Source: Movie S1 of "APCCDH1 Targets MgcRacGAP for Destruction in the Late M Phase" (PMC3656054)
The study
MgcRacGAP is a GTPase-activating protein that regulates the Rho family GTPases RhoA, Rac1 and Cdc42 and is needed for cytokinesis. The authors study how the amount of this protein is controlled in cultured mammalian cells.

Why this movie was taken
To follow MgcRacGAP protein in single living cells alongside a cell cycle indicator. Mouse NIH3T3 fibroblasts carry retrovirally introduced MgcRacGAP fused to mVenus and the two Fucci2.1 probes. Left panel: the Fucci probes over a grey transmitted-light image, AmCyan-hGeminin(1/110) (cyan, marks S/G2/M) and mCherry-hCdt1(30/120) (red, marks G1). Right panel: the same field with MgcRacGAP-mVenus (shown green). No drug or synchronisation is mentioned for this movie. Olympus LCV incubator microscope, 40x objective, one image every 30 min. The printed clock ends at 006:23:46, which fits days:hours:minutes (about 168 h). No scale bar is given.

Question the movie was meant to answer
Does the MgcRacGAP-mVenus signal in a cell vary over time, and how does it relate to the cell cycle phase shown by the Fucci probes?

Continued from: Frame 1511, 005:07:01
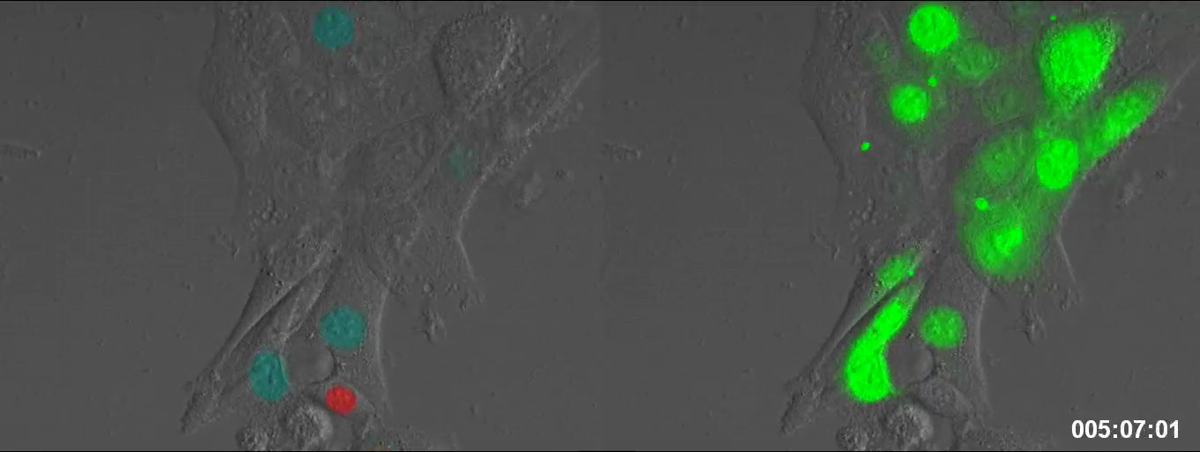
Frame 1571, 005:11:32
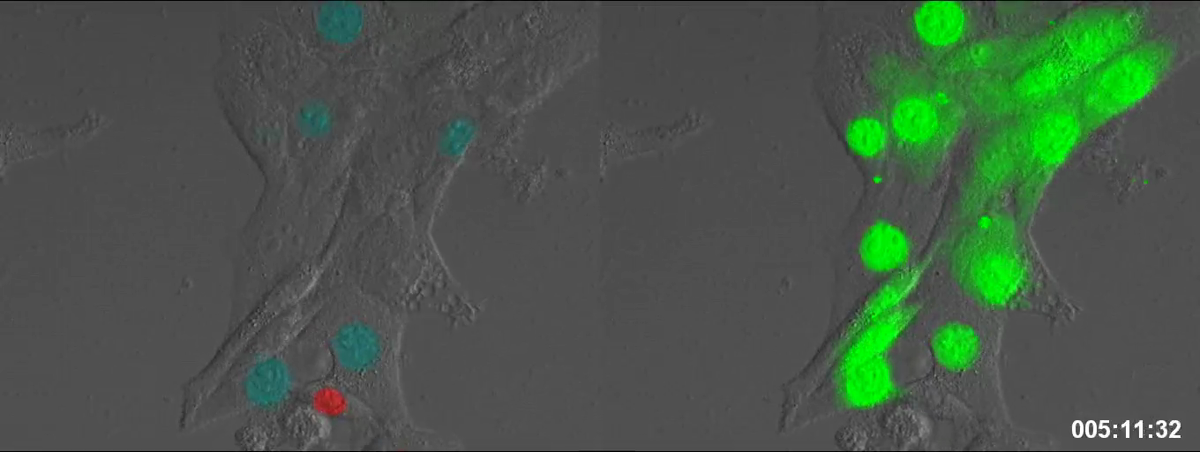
Several fibroblasts rebuild MgcRacGAP in parallel, and no division is visible. Two left nuclei, probably the daughters born around 005:00:59, go from nearly undetectable at 005:07:01 to strongly filled by 005:11:32. The lower becomes visible by 005:08:31 and the upper by 005:09:31, so accumulation takes only 2–3 h, with neither Cdt1 nor clear geminin showing. If these are those daughters, their low period lasted roughly 5–6 h, shorter than the 8–10 h seen earlier.

Geminin now follows MgcRacGAP in two older nuclei: the upper-left one shows it faintly from 005:09:01 and the right-hand one strengthens, supporting S entry after the fusion has begun to rise. The small Cdt1-positive cell still lacks detectable MgcRacGAP.

The two central cells draw apart with a dot between them, perhaps an old midbody remnant. The lower one's bright patch gives way to a nuclear rise, so G1/S is possible, but without Fucci signal its phase remains unresolved.

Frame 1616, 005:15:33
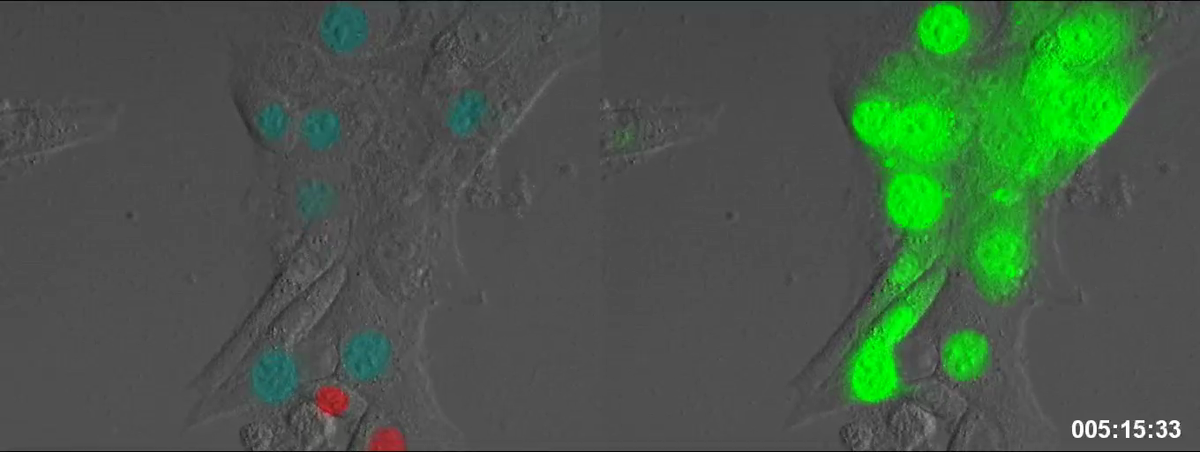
Two probable sisters on the left now accumulate geminin after refilling with MgcRacGAP, which places the fusion's rise around G1/S. The upper nucleus has only a trace of geminin at 005:11:32 but is clearly positive from 005:13:02; the lower turns faintly positive at 005:13:02 and strengthens slowly as its cell moves up beside the others. The lower regained MgcRacGAP first yet shows geminin last, so its lag is about 4 h against 2–3 h in the upper. Such variation could reflect probe expression and detection limits as much as a true difference in the timing of APC/C inactivation.

A Cdt1-positive nucleus returns to view at the lower edge and, like the small one nearby, lacks detectable MgcRacGAP, again linking G1 with a low level.

No division is visible. The crowded right-hand cells look brighter partly because they overlap and saturate the display. The lower central cell's nucleus stands out less by 005:15:33, without geminin, so its proposed G1/S state gains no support.

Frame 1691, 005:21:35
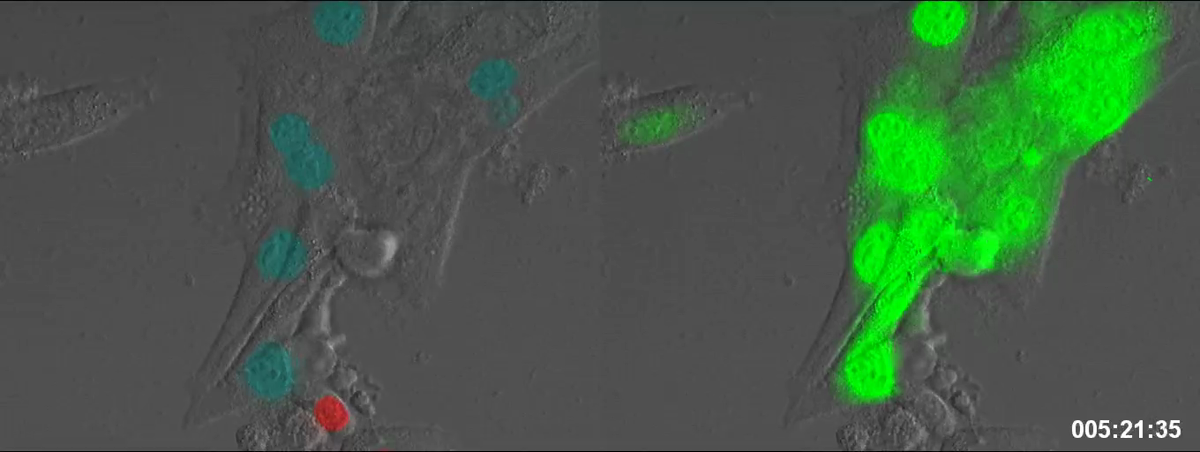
The lower-right S/G2 fibroblast enters mitosis and destroys its geminin. Its nucleus still held both proteins at 005:19:04, nearly a day after it exchanged Cdt1 for geminin. By 005:19:34 geminin and MgcRacGAP had spread diffusely through the cell, as expected after envelope breakdown, and it was round at 005:20:05. By 005:21:05 geminin was gone and two separate bodies were blebbing violently, probably nascent daughters; the ragged look resembles earlier mitotic exits here, all from cells carrying the extra MgcRacGAP. The upper body has rounded up and looks rich in MgcRacGAP, while the lower has almost none. Overlap with bright neighbours could account for this difference, so the usual lag in MgcRacGAP clearance is not cleanly shown here.

The lower-left probable sister now has clear geminin, consistent with continued S-phase progression. The isolated cell at far left gradually gains nuclear MgcRacGAP without any Fucci signal; G1/S is possible but unproven. A second, smaller geminin-positive nucleus becomes distinct beside the right-hand one, at nearly half its area too large for an ordinary micronucleus, so probably another cell entering S phase. The small Cdt1-positive cell still lacks detectable MgcRacGAP.

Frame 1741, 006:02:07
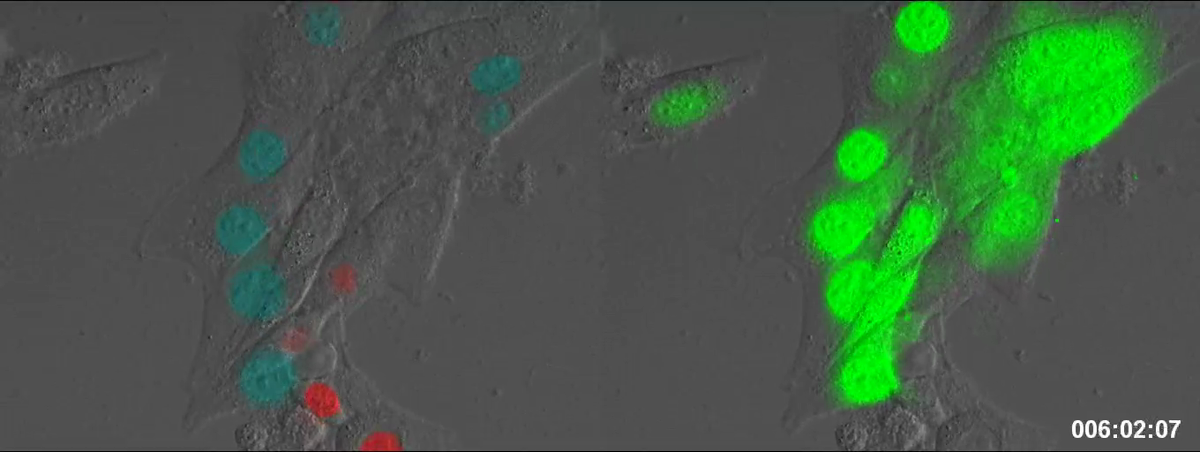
The newborn fibroblasts clear MgcRacGAP and enter G1, completing the division that began around 005:19:34. The upper daughter still holds moderate MgcRacGAP at 005:22:06, but it is much dimmer by 005:23:06 and near background by 006:00:37, roughly 3 h after its geminin was lost. The cell flattens meanwhile, which adds some dimming, but the near-complete loss again favours degradation. Both daughters show weak Cdt1 by 006:00:06 and keep it, as expected once Cdt1 is no longer being removed in S/G2, so both survived the violent blebbing. The lower daughter has little MgcRacGAP throughout, so its clearance was either faster or hidden among bright neighbours.

The left-hand geminin-positive cells slide apart with nuclei intact and full of MgcRacGAP, so their S/G2 continues. The two older Cdt1-positive nuclei, one re-entering at the lower edge, still lack detectable MgcRacGAP. The isolated far-left cell keeps nuclear MgcRacGAP without Fucci signal, its phase unresolved.

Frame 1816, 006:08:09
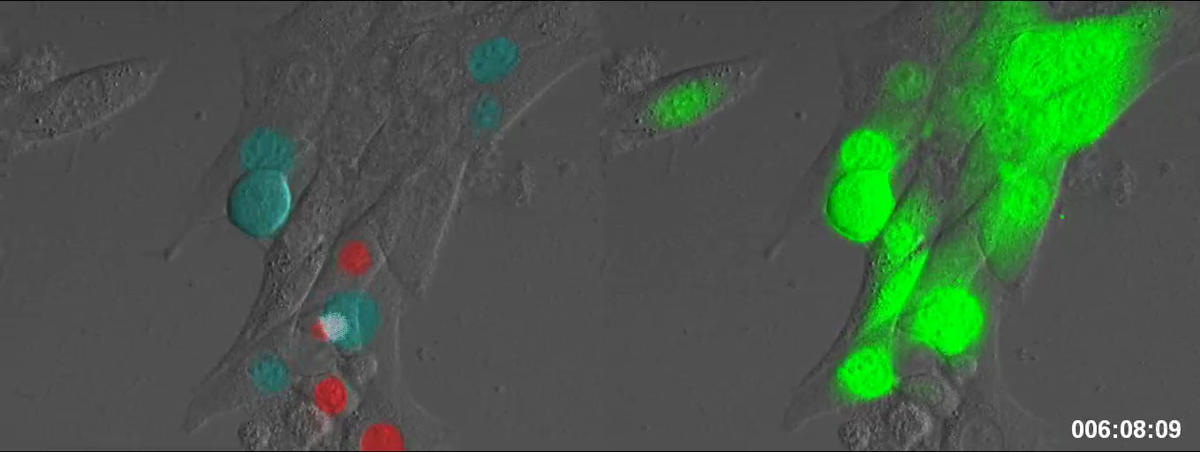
An S/G2 fibroblast on the left enters mitosis, with MgcRacGAP at its usual high level. Its nucleus was intact at 006:07:09; by 006:08:09 the cell has rounded up with geminin and MgcRacGAP throughout, as expected after envelope breakdown. Geminin persists, so it has probably not reached anaphase.

Both daughters born around 005:20 strengthen their Cdt1, continuing G1, and the unobscured one shows no distinct nuclear MgcRacGAP. A neighbouring S/G2 cell migrates past the elongated Fucci-negative cell, and its nucleus comes to lie over the other daughter from about 006:05:08. The apparent double Fucci signal is therefore two superimposed nuclei, not a G1/S transition: a crescent of Cdt1 still protrudes beyond the overlap. That daughter's own MgcRacGAP can no longer be read.

The lowest geminin-positive nucleus shrinks and dims while keeping bright MgcRacGAP; compaction, a focus change or early geminin loss could each explain this. The far-left cell is unchanged.

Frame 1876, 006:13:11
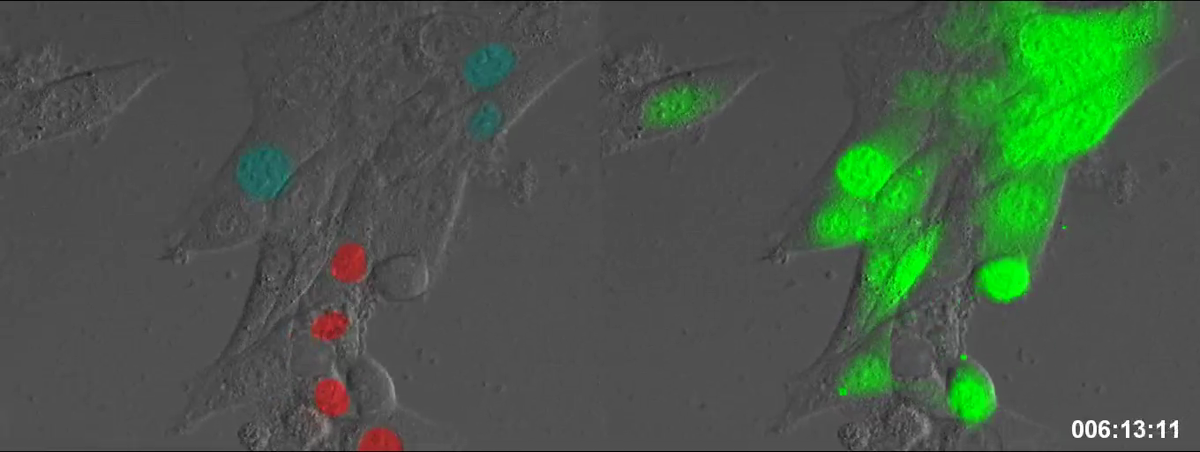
Two S/G2 fibroblasts complete mitosis, and the second catches geminin destruction in progress. It rounds up by 006:11:40 with geminin throughout; at 006:12:11 it is still one sphere, but geminin is nearly gone while MgcRacGAP stays bright. APC/C probably switched on around the metaphase-anaphase transition, before visible furrowing, and spared most MgcRacGAP. By 006:13:11 two widely separated daughters still hold it, with a dot at one's tip, probably midbody material.

The left-hand cell had divided by 006:09:10 into geminin-negative bodies. These respread and dim, yet keep clear nuclear MgcRacGAP about 4 h later, so clearance is slower here. The other left-hand S/G2 nucleus is unchanged.

The G1 daughter, now uncovered, holds Cdt1 and no detectable MgcRacGAP, confirming superposition. The lowest nucleus did lose geminin by about 006:10:10, and its MgcRacGAP then faded, without visible division; APC/C activation without mitosis or an unseen division are both possible.

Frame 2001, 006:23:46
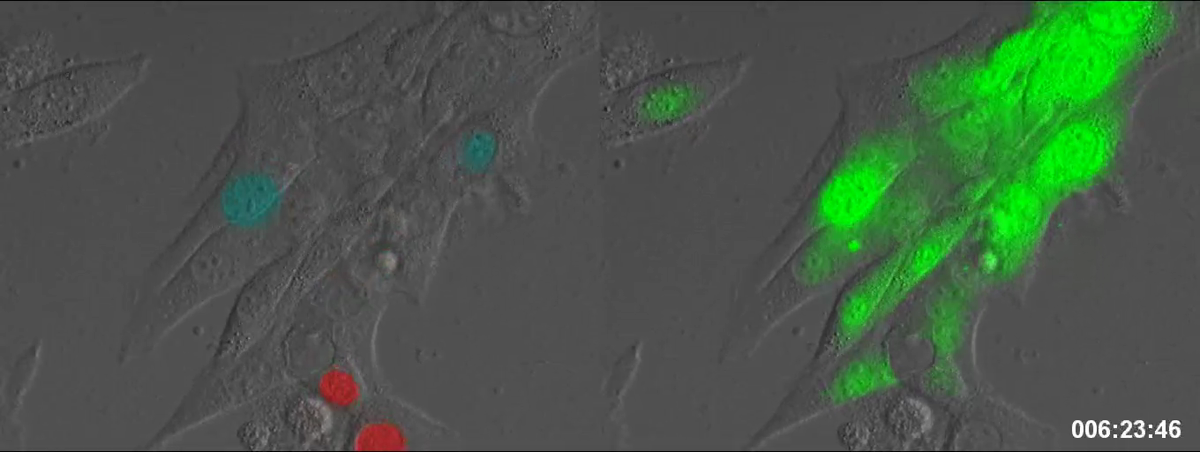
The mitotic pair now clears MgcRacGAP quickly: both bright, rounded daughters have flattened and are close to background by 006:15:12, about 3 h after geminin loss. Flattening adds to the dimming, but degradation still fits best. The left-hand daughters clear more slowly, with their nuclei only faint after 10 h or more and a bright dot, probably a midbody remnant, lying nearby.

The two G1 sisters drift together by 006:20:14. At 006:21:15 beaded, retracting processes appear as their nuclei merge in outline; by 006:22:15 a single rounded mass holds diffuse Cdt1, and from 006:22:46 the signal is gone and only a small refractile body remains. Without geminin, this looks less like S entry than death with nuclear leakage, the same sequence as the Cdt1-positive cell that disintegrated on day 3; whether the sisters fused or one engulfed the other is open.

The upper-right nucleus loses geminin between about 006:21:45 and 006:23:16 without visible rounding, while MgcRacGAP around it stays bright; APC/C activation without mitosis is possible. The smaller geminin-positive nucleus moves away from it and keeps its signal, as a separate cell would. The left-hand S/G2 cell stays high in MgcRacGAP, and the two remaining Cdt1-positive nuclei still lack it.

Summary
In these NIH3T3 fibroblasts, MgcRacGAP accumulates toward division and is removed afterward. In other work it acts in centralspindlin, bundling midzone microtubules and helping activate RhoA for cytokinesis. The starting geminin-positive cell rounded up with MgcRacGAP high, lost geminin by 08:02, and left Cdt1-positive daughters without detectable MgcRacGAP. The loop recurred across lineages over about 168 h. MgcRacGAP filled nuclei around late G1/S, stayed high through S/G2, spread through mitotic cells and faded after geminin loss: within 1–1.5 h in the lower sisters (002:07:13 to 002:08:13), often 2–4 h (003:23:53 to 004:03:24), and over 10 h in a few. Native MgcRacGAP is induced transcriptionally at S entry, and its partner Ect2 is destroyed by APC/C-Cdh1 after mitosis (PMC3158779). Here the fusion is retrovirally supplied and falls far beyond halving, so regulated degradation is likely, with APC/C a candidate. One cell apparently failed cytokinesis around 002:17:45 and became binucleate. One Cdt1-positive cell died by 003:00:17 and two G1 sisters probably died at the end. Several Fucci-negative cells kept MgcRacGAP in unresolved phases.

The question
Yes: MgcRacGAP-mVenus varies over time and broadly follows cell cycle phase. Geminin-positive nuclei are usually bright, whereas most Cdt1-positive nuclei lack detectable signal, as the neighbouring nuclei at 003:21:22 and 004:07:55 show. One cell stayed Cdt1-positive for nearly three days with no detectable MgcRacGAP until the end. The match is not exact. MgcRacGAP outlasts geminin at mitotic exit, and in most traceable nuclei it reappears about 2–4 h before geminin, in three while Cdt1 remained (about 001:12:09, 003:08:19 and 004:19:28). One nucleus did the reverse, with geminin about 5 h earlier. Detection limits could explain part of these gaps. In the companion movies, daughters carrying the normal protein lose most signal, whereas daughters of a mutant lacking residues 537–632 visibly keep it, which supports degradation needing that region. This movie alone does not identify the mechanism, and saturation, overlap and Fucci-negative cells limit any population estimate.

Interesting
1. MgcRacGAP outlasts geminin. At 006:12:11 an unsplit cell has nearly lost geminin but stays bright. Sequential destruction could preserve MgcRacGAP for cytokinesis. The lag is well supported; its cause is not. Test with unsaturated imaging every few minutes, Cdh1 depletion and degron mutants.

2. Bright MgcRacGAP dots persist after daughters clear the rest, as at 21:05 and 004:03:24. Midbody remnants may shield the protein from turnover. Their identity is probable and shielding a guess. Test with MKLP1 or CEP55 co-labelling and photobleaching.

3. A probable binucleate cell refilled both nuclei together from 003:10:50, gained geminin by 003:16:51, rounded as one body at 004:05:54 and then cleaved, so failed cytokinesis did not block another cycle. That excess MgcRacGAP caused the failure is speculation. Test with a membrane marker, EdU and graded expression, comparing binucleation rates with mVenus-only controls.

